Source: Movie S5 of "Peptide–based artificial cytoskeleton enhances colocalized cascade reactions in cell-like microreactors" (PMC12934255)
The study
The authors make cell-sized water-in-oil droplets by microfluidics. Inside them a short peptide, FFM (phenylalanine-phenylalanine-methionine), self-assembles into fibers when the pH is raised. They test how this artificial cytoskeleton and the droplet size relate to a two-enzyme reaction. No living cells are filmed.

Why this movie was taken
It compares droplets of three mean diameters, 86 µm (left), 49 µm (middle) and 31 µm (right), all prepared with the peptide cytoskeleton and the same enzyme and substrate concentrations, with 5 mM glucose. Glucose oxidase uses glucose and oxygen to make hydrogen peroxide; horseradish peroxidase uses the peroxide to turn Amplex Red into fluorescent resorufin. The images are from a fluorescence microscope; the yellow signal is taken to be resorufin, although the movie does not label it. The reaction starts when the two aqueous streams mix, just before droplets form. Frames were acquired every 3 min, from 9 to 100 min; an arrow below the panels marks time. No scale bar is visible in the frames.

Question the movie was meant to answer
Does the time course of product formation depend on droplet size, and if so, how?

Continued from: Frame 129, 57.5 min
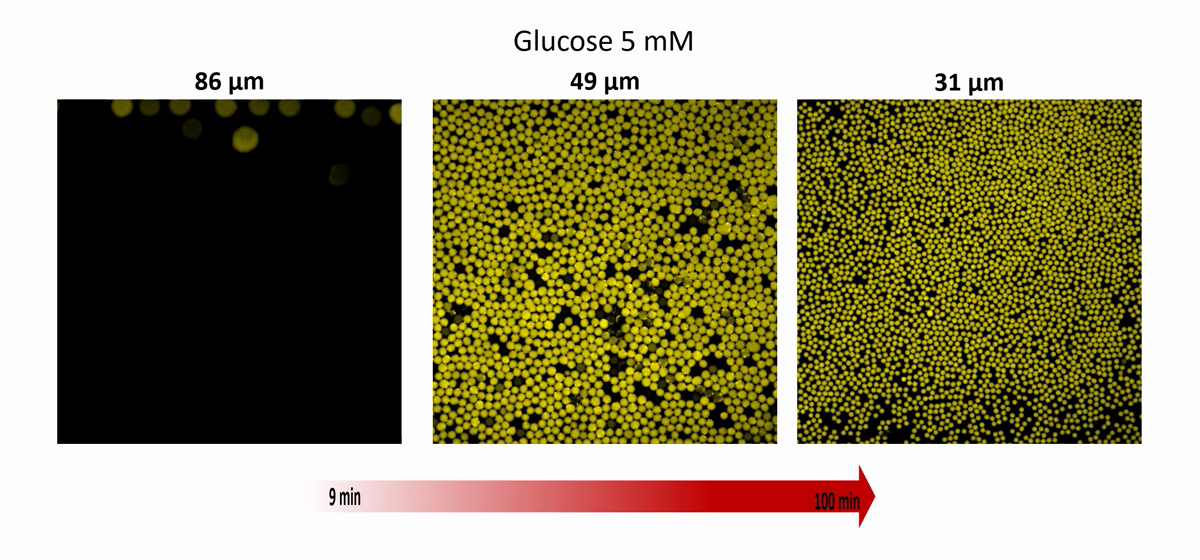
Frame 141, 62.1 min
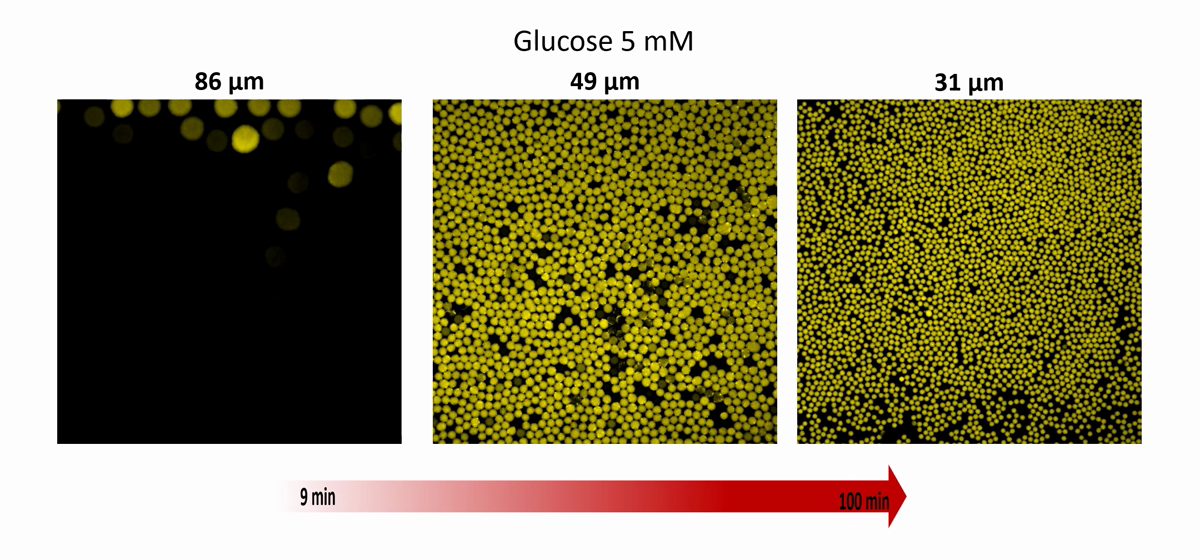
The largest droplets are speeding up as a population, with laggards turning on both beside the border and deeper in the field. In two acquisition steps, the second larger, a second row of 86 µm droplets becomes faintly visible and three appear in a chain leading inward from the isolated inner droplet, which brightens in place. The chain could reflect small molecules passing between neighbours, but its middle droplet leads, so differences in enzyme or fiber content probably matter too. The inner droplet's patchy signal has become a nearly full disc, which weakens my idea of fixed uneven fibers and favours a signal near threshold.

The brightest 86 µm droplet now outshines most 49 µm droplets, so the smaller droplets' plateau is probably not simply display clipping. It does not follow that it holds more resorufin: 86 µm droplets appear about 3.5 times as wide as 49 µm ones instead of 1.8 times, so their field is magnified about twofold more, and optics and droplet thickness both affect the signal. The 49 µm population gains nothing; the 31 µm layer slides sideways by about half a droplet diameter without gaining resorufin, consistent with finished reactions.

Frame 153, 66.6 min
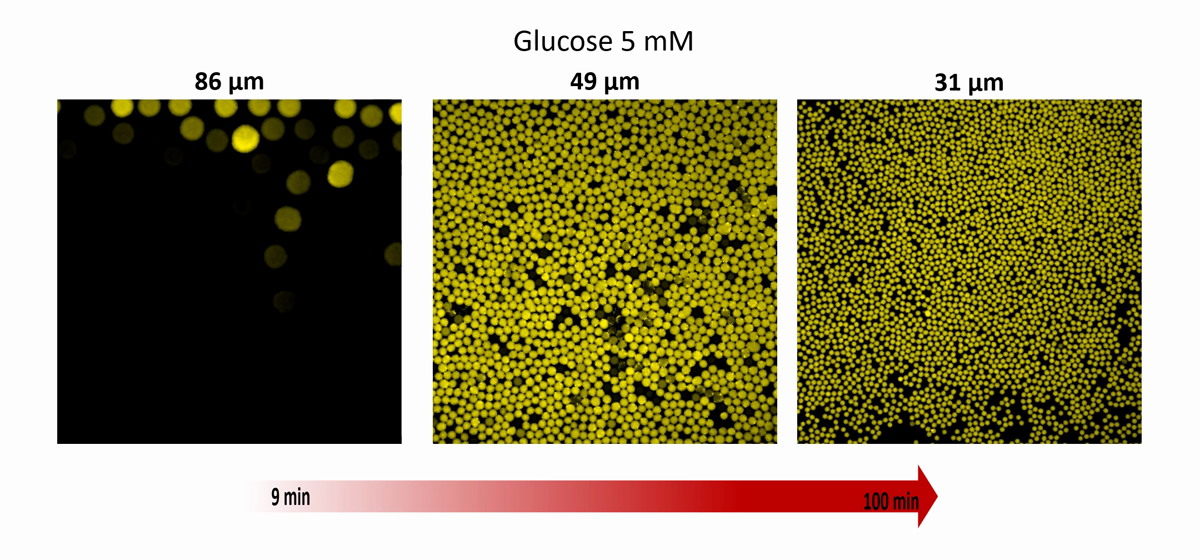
The largest droplets are still converting Amplex Red, and their reaction now reaches deeper into the field. Of two acquisition steps, the first is larger: the 86 µm droplets in the inward chain brighten in place, a fourth becomes visible beyond them, and very faint discs appear behind the border. The second step adds signal to the chain but almost no new droplets.

The chain now roughly fades with distance from the bright inner droplet, which fits transfer of peroxide, resorufin or another small molecule. However, its second droplet still outshines the first, and visible gaps separate the members, so any transfer would have to cross oil or pass through undetected droplets. Another droplet turns on at the field's side, well away from the chain, which favours independent timing set by enzyme loading, fiber content or local oxygen.

The 49 µm droplets brighten together by almost a tenth in the first step, laggards no more than leaders, so an optical change is likelier than renewed synthesis. The 31 µm layer slides by less than half a diameter and opens at its loose margin without brightening. Both remain consistent with a plateau, while the 86 µm population is still far from one.

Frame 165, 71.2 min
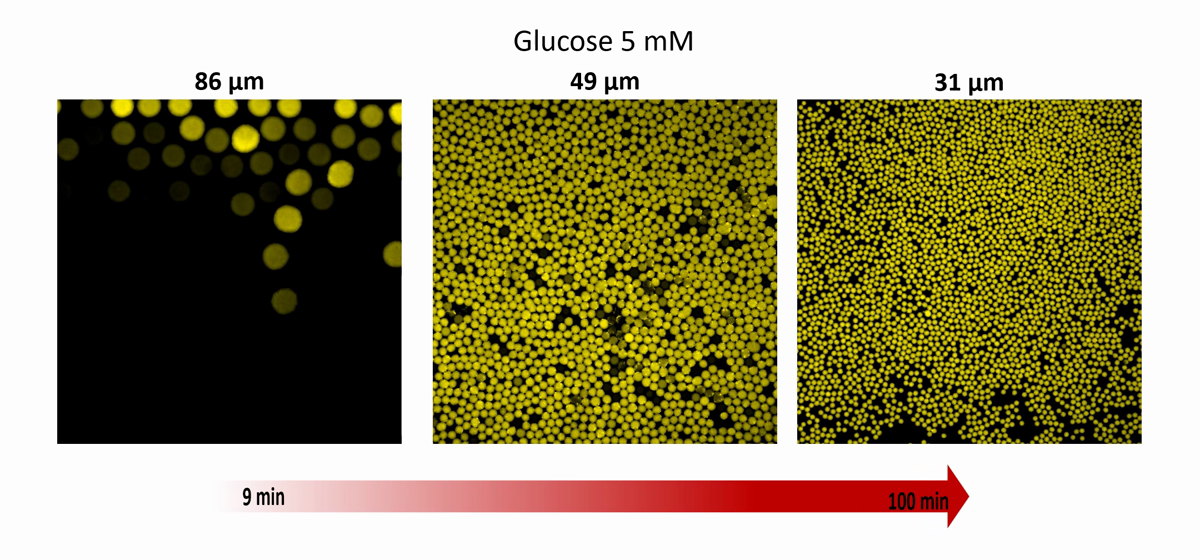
The reaction in the largest droplets is spreading inward along a broader front. Of two acquisition steps, the second is much larger: the faint 86 µm droplets behind the border become clear discs, and a sparse third row appears beyond them. These droplets brighten in place while the brightest border droplets barely change, so continued peroxide production and use explains this better than drift or a general gain change, although the brightest may be near the display ceiling.

I earlier called this progress sparse, unlike the 31 µm layer; it now looks more like that layer's front. Row-by-row onset fits oxygen or another small molecule supplied from the border, though droplet age or uneven illumination could mimic it. The inward chain brightens throughout but does not lengthen, and its second droplet still leads the first, so droplet-to-droplet transfer gains no support and individual loading probably matters.

The 49 µm population gains no signal and the 31 µm droplets only rearrange at their loose margin, consistent with their plateaus.

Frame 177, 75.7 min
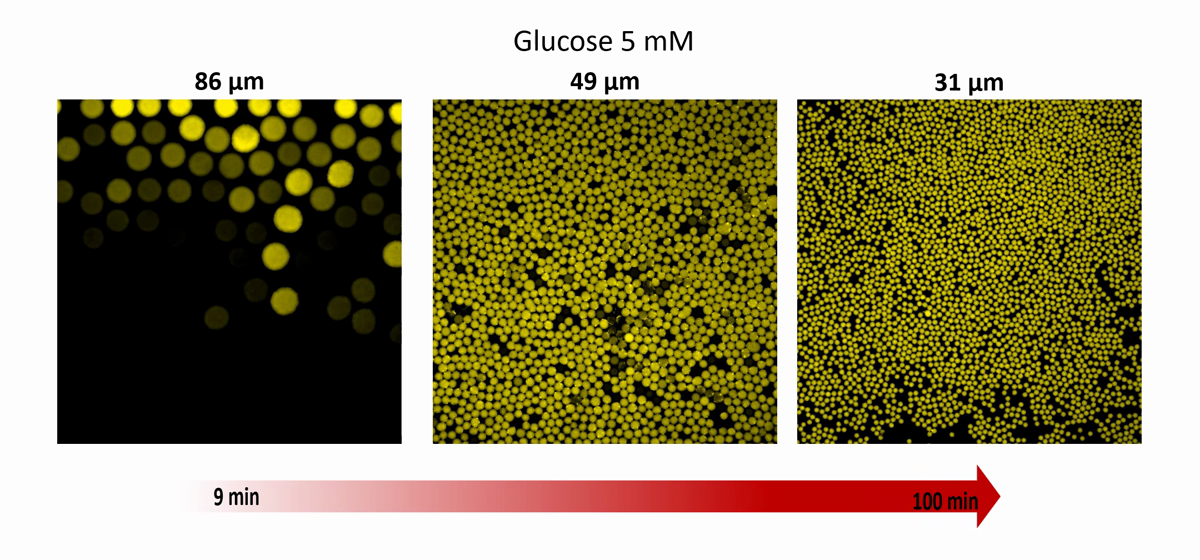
The reaction in the largest droplets is advancing on two patterns at once. Over two comparable acquisition steps, the third row of 86 µm droplets fills in and a faint fourth follows, fitting supply of oxygen or another small molecule from the border. Yet a small cluster and a separate droplet also turn on much deeper, level with the end of the chain, while droplets between stay dark or fainter. A single front cannot produce that, so local timing probably also depends on enzyme loading, fiber content or droplet age.

The chain's last two members brighten strongly and approach its leader, which has itself nearly stopped gaining below the display ceiling, as if at a real limit. Very faint droplets now appear beside the chain, so some of its dark surroundings held slow droplets. Their lag next to bright neighbours argues against rapid exchange of resorufin.

The 49 µm population dims together in both steps, by about a tenth overall. Bleaching, dye loss to oil or over-oxidation could do this, but the population has swung up and down before, so focus or illumination is likelier. The 31 µm population stays at its plateau.

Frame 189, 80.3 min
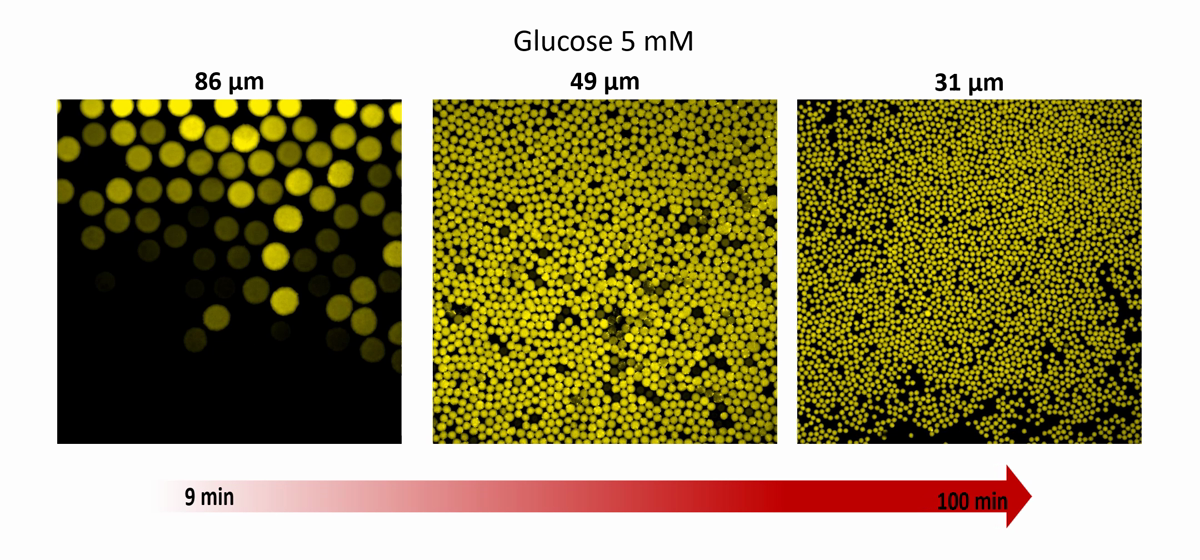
The largest droplets are closing the gap between the border front and the early droplets deeper in the field. Over two comparable acquisition steps, the fourth row of 86 µm droplets fills in, and formerly dark neighbours around the chain become faintly detectable. The intervening region therefore held slow droplets, so broad supply from the border with individual delays now explains the pattern better than two separate fronts. New signals also appear beside deep leaders, including one next to the isolated droplet and another beyond the chain's end. This could reflect small-molecule exchange or shared local conditions, but another faint droplet appears far from any bright one. The deepest quarter stays undetectable.

The 49 µm population regains its brightness together, mostly in the first step, as an optical swing would; bleaching, dye loss or over-oxidation should not reverse this way. The 31 µm population holds its plateau while the whole layer drifts by about a quarter of a droplet diameter, most at its loose margin.

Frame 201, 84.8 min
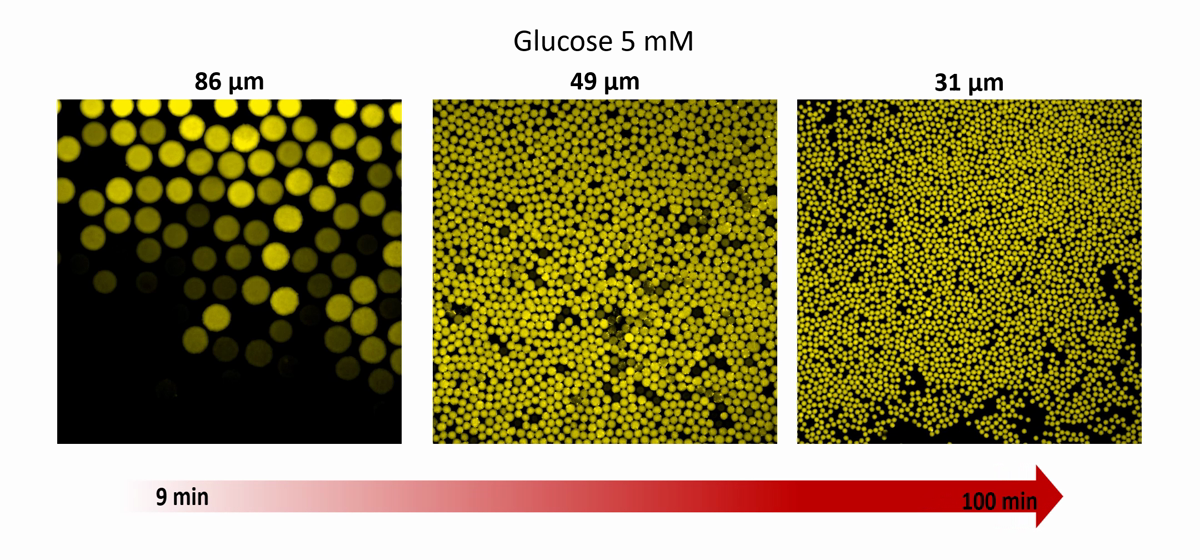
The largest droplets are slowly extending the relay into the deepest quarter of their field, which was dark until now. Over two comparable acquisition steps, two 86 µm droplets emerge beside the end of the chain, closing part of the gap to the deep cluster, others appear deeper along the field's side, and the second step leaves barely visible traces beyond them. The two beside the chain start as patchy signals and become even discs in place, again favouring a detection threshold over dye fixed on uneven fibers.

The advance is uneven: droplets near the deep leaders light up while much of the opposite inner corner stays dark. Local oxygen or exchanged small molecules could cause this, as could shared droplet age. Laggards gain clearly while the brightest droplets change little. Several chain droplets have levelled off well below the display ceiling, so they have probably really slowed, perhaps because Amplex Red is spent.

The 49 µm population dims slightly again, supporting a reversible optical swing rather than product loss. The 31 µm population stays at its plateau, so the largest droplets alone remain visibly unfinished.

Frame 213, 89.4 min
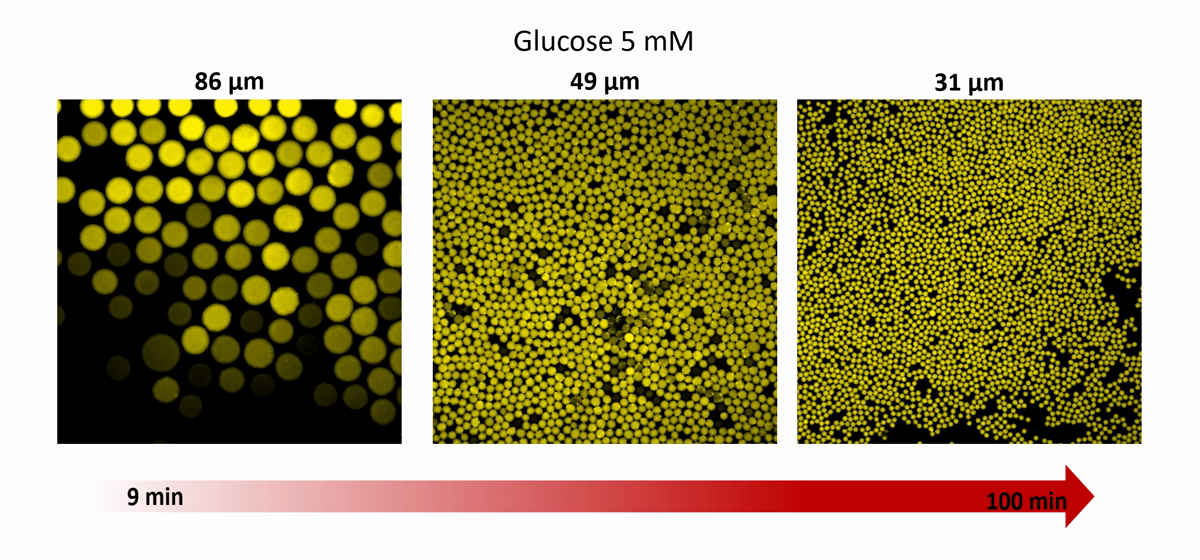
The largest droplets are now bringing most of their remaining dark field past detectable resorufin. In two acquisition steps of similar size, new 86 µm droplets appear in the opposite inner corner and around the chain's end, then brighten in place, as expected from continued peroxide production and use. The lit region now reaches almost the whole field, though the innermost corner stays dark. Droplets far from any bright leader also turn on, which favours delayed individual reactions over transfer from leaders alone.

One newly lit droplet is about 1.4 times its neighbours' diameter, roughly 2.6 times their volume, so it may be two or three fused droplets, or have formed oversized. It stays dim beside bright neighbours despite its longer light path, implying less resorufin per volume. That fits slower reaction at larger size, but equally small neighbours lag too, so one droplet proves little.

The 49 µm population dims slightly, probably optically, and the 31 µm droplets rearrange across about half of their layer without a lasting change; both plateaus hold.

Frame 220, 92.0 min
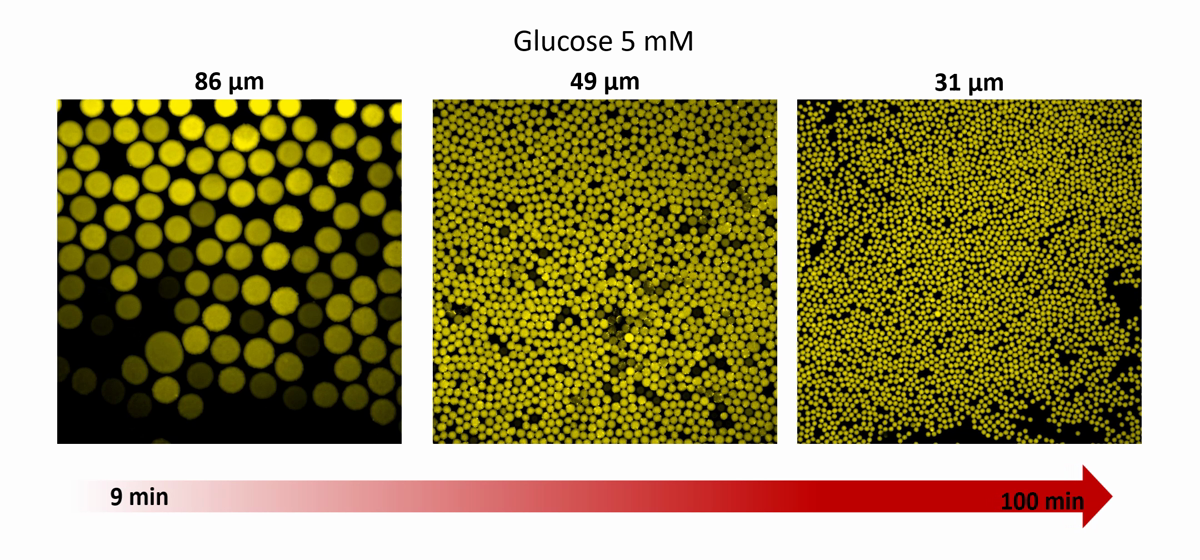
The largest droplets are still slowly accumulating resorufin, but most of the change now comes from movement rather than chemistry. In the first acquisition step, a few deep 86 µm laggards cross into faint view and dim droplets gain, while the bright ones dim together by about 5%, probably optically. In the second, the packing on one side gives way: droplets crowd in from beyond the field and push their neighbours inward. Many arrive already filled with product, so this rise in lit droplets is not a burst of enzyme activity. Evaporation may drive it: the authors give evaporation as the cause of late droplet movement in their stability movie.

The newcomers are bright near the border where the reaction first appeared and dimmer deeper in. The gradient in progress therefore extends beyond the imaged area, though shading or focus could mimic it because they moved mainly sideways. Dim droplets stay dim among brighter newcomers, consistent with little immediate resorufin exchange. The oversized droplet is squeezed slightly out of round but stays intact.

The 31 µm layer also shifts, by up to about one droplet diameter, without clear brightening, and the 49 µm population is essentially unchanged, so both plateaus hold.

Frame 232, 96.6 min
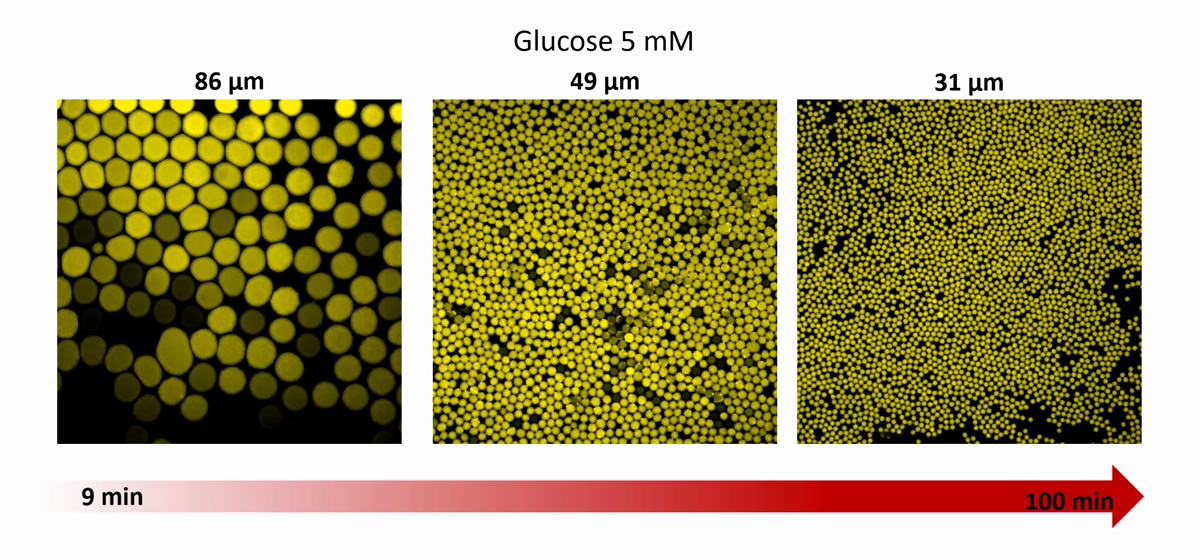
The largest droplets are being pressed together faster than their chemistry changes. In a single acquisition step, more droplets crowd in from the side where the packing had already given way, and oil gaps narrow to thin seams as round 86 µm droplets become rounded polygons. Their typical area hardly changes, so oil is leaving the gaps rather than the droplets swelling; evaporation could drive this. No fusion is evident among them, so a stabilised oil film probably keeps them apart, and whatever fiber network they hold yields to this pressure. The oversized droplet stretches further but stays intact.

Bright and dim droplets now touch closely yet keep distinct resorufin levels, extending the evidence against rapid exchange, though one image cannot exclude slow transfer. Faint droplets appear in the formerly dark inner region, but crowding prevents separating new synthesis from arrival. Several droplets have ragged outlines. Before the crowding, the roughest outlines belonged to droplets that had turned on earliest for their distance from the border, so dense or interface-bound fibers may speed the relay; this is a correlation only.

The 49 µm population brightens by about a tenth together, probably optically, and the 31 µm layer shifts slightly, so both plateaus hold.

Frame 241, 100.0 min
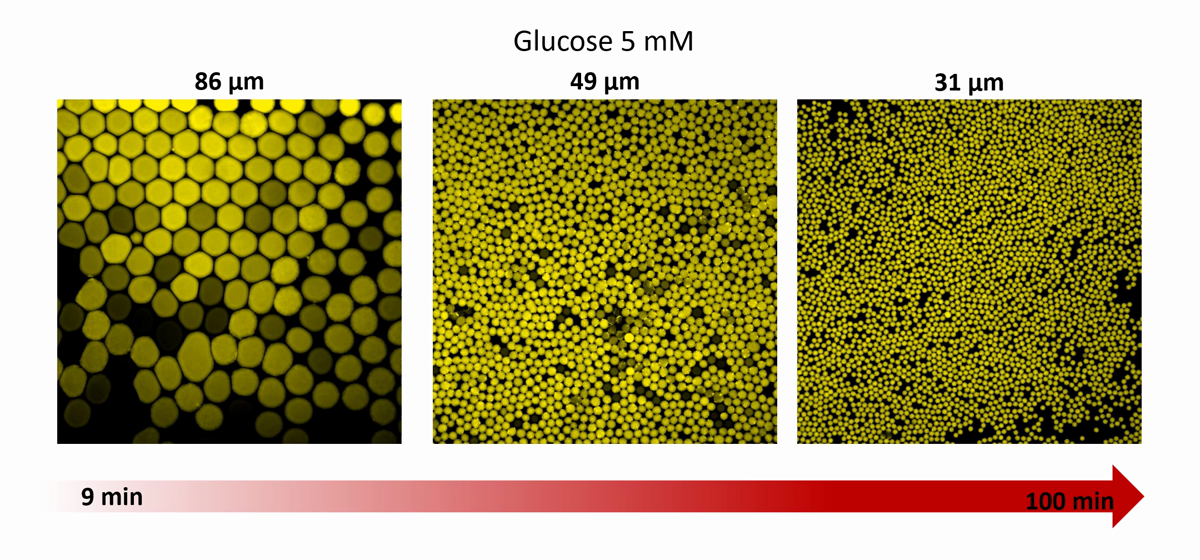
The largest droplets end the movie tightly packed, with their reaction still unfinished. Over two acquisition steps, neighbours on the crowded side press together into a near-hexagonal lattice, and the oversized droplet becomes more angular without merging further. Two barely visible droplets appear in the dark pocket beside it, one of them showing as a faint crescent a step earlier. The pocket had stayed open under this pressure, so it probably held unlit droplets rather than oil, although these two could also have been pushed in.

Dim droplets, now in contact with bright ones on most sides, gain little, so any resorufin exchange is too slow to even them out within minutes. Differences in enzyme loading, fiber content or age probably persist.

The 49 and 31 µm populations hold their plateaus. The time course therefore differs between these fields. A few 49 µm droplets appeared first, but half of each population became detectable near 31 min at 31 µm, 38 min at 49 µm and 74 min at 86 µm, so smaller droplets were faster as populations. Slower oxygen supply per volume could explain that order, but not the few precocious 49 µm droplets. Imaging position may contribute, and one field per size cannot settle the cause.

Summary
Each droplet encloses FFM fibers and a two-enzyme relay: glucose oxidase makes peroxide from glucose and oxygen, and horseradish peroxidase uses it to turn Amplex Red into resorufin. Brightness should therefore report accumulated product.

At 9 min, about 5% of the 49 µm droplets already held resorufin, while the other fields were almost dark. The 31 µm droplets became detectable as a group near 25 min, in place and from the field's edges inward. They filled nearly the whole field by 39 min and evened out by about 44 min. Most 49 µm droplets became detectable later, between 35 and 48 min. Both populations then held plateaus with small shared swings that are probably optical; spent Amplex Red is the likely limit.

The 86 µm droplets first appeared near 48 min along one border. Detectable reaction reached deeper rows through 89 min, with some deep droplets turning on early. From about 92 min, droplets crowded in and packed together, perhaps through evaporation, mixing arrival with synthesis. The population was still uneven at 100 min.

The first image is held, so labelled times before about 50 min probably run several minutes late. The order of events is unaffected.

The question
Yes, in these fields: smaller droplets were faster as populations. Half of the droplets were detectable by about 31 min at 31 µm, 38 min at 49 µm and 74 min at 86 µm, and the order is the same at higher thresholds. Only first detection breaks it, because a few 49 µm droplets were bright at 9 min. The 31 and 49 µm populations were near plateau at 57.5 min, when only about a dozen 86 µm droplets were detectable.

This fits slower oxygen supply per volume in larger droplets, but the movie does not test that cause. Timing also varied with position in a field, and the 86 µm field is magnified about twofold more, so brightness cannot be compared across sizes. Replicate fields, calibrated intensity and a fiber-free control at 5 mM glucose are missing. In companion movies at 83 and 200 mM, fiber-free droplets stayed dim and fairly uniform, whereas fiber-containing ones became bright, unevenly and one after another.

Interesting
1. Droplets differ mainly in delay. Once detectable, 86 µm droplets that became bright climbed most of the way in about five acquisitions (roughly 13 min), whether they started early or late. Onset moved inward from edges at 31 µm (25–39 min) and 86 µm (48–89 min), so oxygen or another small molecule may enter from outside; age, focus or illumination could contribute. Test with an oxygen-sensing dye, controlled oxygen and isolated droplets.

2. Among 86 µm droplets at a given depth, those with the roughest outlines had turned on earliest (outlines at 87–90 min). Fiber content or its binding at the interface may set the delay. This is a correlation in one field. Label the fibers and both enzymes, and follow single droplets.

3. Neighbouring 86 µm droplets kept different resorufin levels even when pressed together at 96–100 min, so exchange through oil is slow over minutes. In other fluorinated-oil emulsions it takes hours (PMC4735829) or about half an hour for nearly half the dye (PMC6778136), so it could still matter over the whole movie. Mix resorufin-filled and empty droplets in this oil.

